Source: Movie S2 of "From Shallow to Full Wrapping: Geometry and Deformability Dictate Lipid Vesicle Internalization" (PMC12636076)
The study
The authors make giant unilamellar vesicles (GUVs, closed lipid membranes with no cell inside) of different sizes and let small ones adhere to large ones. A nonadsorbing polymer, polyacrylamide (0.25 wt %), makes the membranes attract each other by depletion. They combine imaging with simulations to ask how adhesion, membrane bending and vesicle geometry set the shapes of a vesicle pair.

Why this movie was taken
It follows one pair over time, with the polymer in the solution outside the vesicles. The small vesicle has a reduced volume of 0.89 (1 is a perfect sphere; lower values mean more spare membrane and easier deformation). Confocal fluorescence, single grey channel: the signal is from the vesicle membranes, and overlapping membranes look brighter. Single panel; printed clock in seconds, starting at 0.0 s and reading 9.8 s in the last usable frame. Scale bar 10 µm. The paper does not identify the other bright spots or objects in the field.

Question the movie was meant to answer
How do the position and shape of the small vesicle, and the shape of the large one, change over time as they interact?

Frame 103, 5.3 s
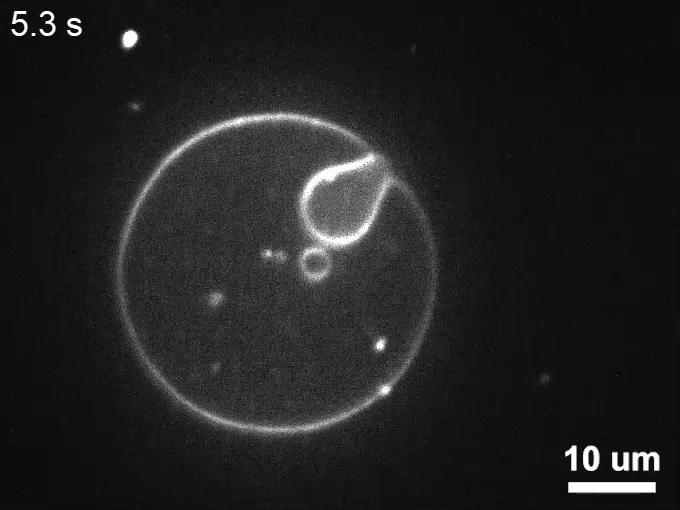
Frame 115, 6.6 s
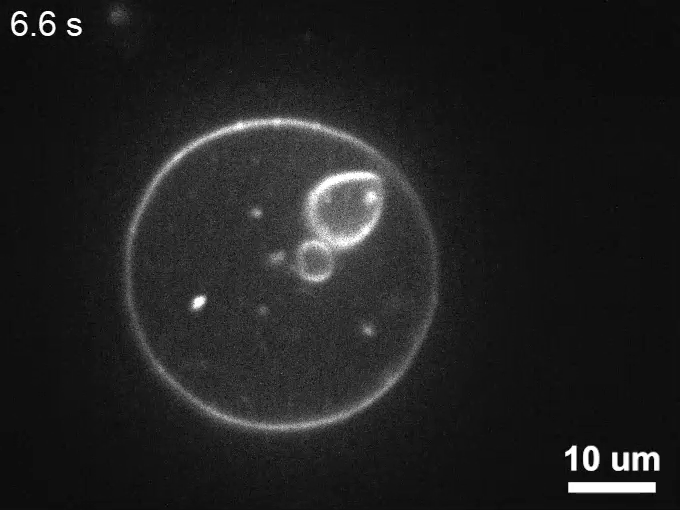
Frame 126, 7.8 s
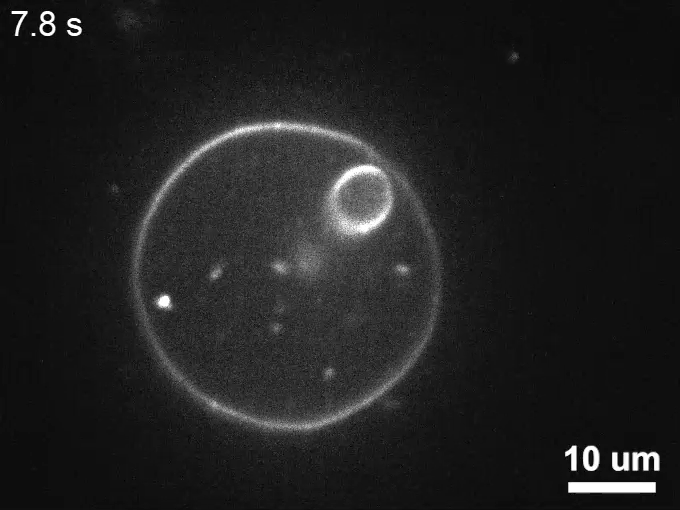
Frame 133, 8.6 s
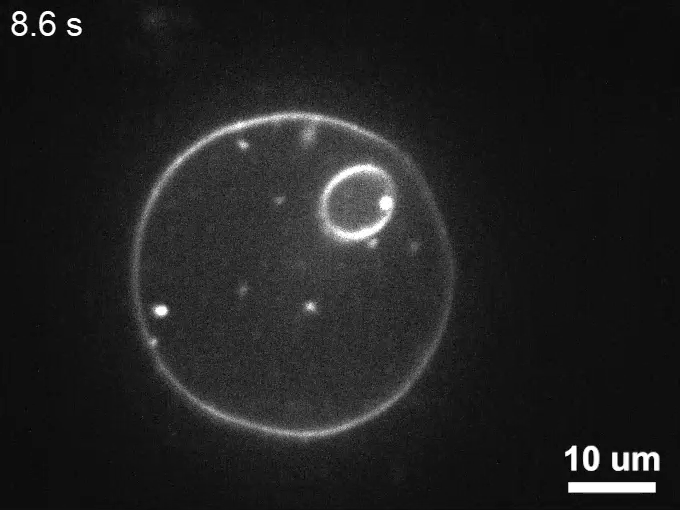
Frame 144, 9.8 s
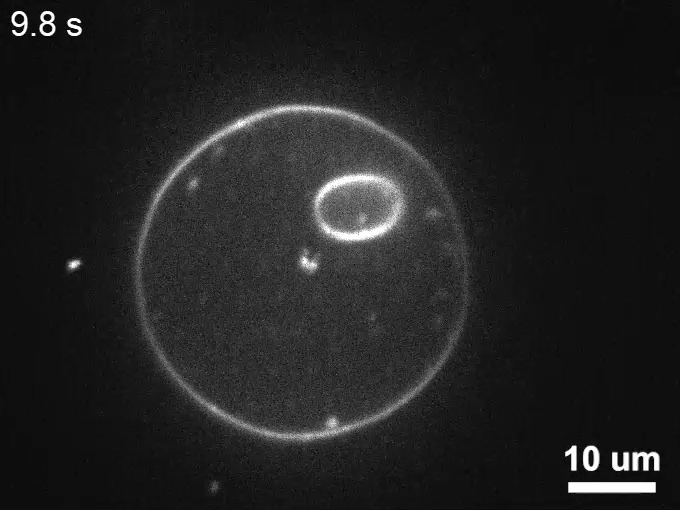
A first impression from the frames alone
The wrapped vesicle comes away from the large membrane after the mouth closes, suggesting scission without protein machinery. Seen: the mouth narrows to a point at about 6.0-6.2 s, and a gap opens by about 6.5 s. The gap nearly closes by 7.8-8.1 s, then widens to about 4 µm with no pit or visible tether. The rim stays bright all round, as expected for a double bilayer. Known: a fully wrapped particle normally stays joined by a narrow neck unless the neck is cut. Inference: the neck may have been cut, or a thin tether may lie out of plane. The companion pair is described in the notes as staying attached at one point, which would make this pair different.

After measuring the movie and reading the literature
Engulfed vesicle sits apart; scission not shown
After a large lipid vesicle swallows a smaller one, the wrapped vesicle ends up a few micrometres from the outer membrane in the imaged slice, but the slice was shifting and nothing tests whether the connecting neck was cut or only lies out of view.

Scission was not tested here: there is no z-stack, bleaching or long tracking after closure. What can be claimed is narrower. In 1 of 3 pairs filmed to full wrapping, the wrapped vesicle ends up apart from the large membrane in the imaged slice; in 0 of 3 is a cut neck demonstrated.

The late gap is in the pixels. The mouth tapers to a point on the large membrane in frames 106-113. The rims are about 1-1.8 um apart in frames 122-130, near touching at this resolution, then about 3.3 um by frames 136-140 and 4.7 um at frame 144; two segmentations agree. The rim is about twice as bright as the large membrane, consistent with a double bilayer, but it is partly saturated and uneven by sector.

The slice was moving or the vesicles were turning. The large section shrinks to 17.3 um radius at frames 127-128 and grows to 19.0 um by frame 144; the small section also shrinks and regrows; the companion ring goes out of focus. While the gap widens, the wrapped vesicle moves only about 1 um in the image. A geometric bound allows direct contact just outside the plane in about half to two-thirds of fits at frames 118-128, so the early gap need not be detachment. Against my own reading, it allows contact in at most 9% of fits at frames 140-144 if the large vesicle is near-spherical. The late separation is therefore probably real, and a persisting connection would have to be a micron-scale tether. I saw no tether, but my automatic search was spoiled by bright particles, and my dent test missed the obvious cusp in S3.

The 2 other fully wrapped pairs do not repeat it: S3 stays at or very near a cusp, and S5 remains in contact. S1 and S4 reach only partial wrapping.

The paper prints the separated state of this pair in Fig 3B at 10.7 s without remark; its text and supplement hold that a narrow neck persists. By inference, adhesion with L = 0.6 um gives only a few pN at the neck, below the forces at which GUV necks were cut in PMC7021675. Protein-free uptake ending in inferred fission is already reported for silica particles in GUVs (PMC4311713), and reversible engulfment with a persistent neck for condensates (PMC11187966).

Verdict: late separation likely in this pair; cause untested. Persistent neck or unseen tether about 75%, fission about 20%, incomplete closure about 5%.

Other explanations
1) Protein-free scission with release into the lumen (about 20%). For: late gap of 3-5 um, no visible tether, no evident pit after f131, bright rim; sucrose inside both vesicles makes sedimentation an unlikely cause. Against: not tested; less than 2 s of late gap; low estimated constriction force; 0 of 2 other fully wrapped pairs show a gap.
2) Pure section effect with the wrap touching above or below the plane (part of the main reading): likely for f118-130, but 2-9% at f140 and 0-3% at f144 for a spherical large vesicle. Gravity flattening or v_large of about 0.86 would raise this by an amount I did not calculate.
3) Never fully enclosed, mouth open out of plane (about 5%). Against: rim brightness and the paper's classification as fully wrapped.
4) Display or splicing artefact: not supported; the sequence is smooth and two segmentations agree on the late gap.

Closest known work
PMC12636076 (source, opened): same pair, separation printed in Fig 3B; connected neck assumed. Nothing is left as new in the image itself; only the unproven neck state is left.
PMC4311713 (opened), nearest outside paper: protein-free GUVs take up silica nanoparticles that then diffuse freely inside; authors infer fission of the membrane sheath. Same: protein-free uptake inferred to end in fission. Different: hard nanoparticles, not a 10 um vesicle held by depletion.
PMC7021675 (opened): GUV necks cut by spontaneous curvature from bound proteins, with loss of lipid exchange shown. Different: protein-generated curvature, no cargo.
PMC11187966 (opened): reversible light-driven condensate endocytosis in GUVs, so a nanometric neck must persist. Same: full engulfment of soft cargo.
PMC9899248 (abstract opening only): simulated droplet engulfment with neck fission.

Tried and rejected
First contour fit: rays locked onto the small vesicle near the contact; only large centre and radius used. Frames before 118 in checks: segmentation caught the companion ring; discarded. Kink test in a check crashed; its repeat failed its positive control on S3. Tether search: gap-sector excess larger than control but with bright particles in the sector; unusable either way. Faint curved thread at f143, lower left of the wrap: one frame, beside a moving bright particle, away from the former mouth; not counted as a tether. Not run, because not possible with these data: z-stack, bleaching, long-term tracking.

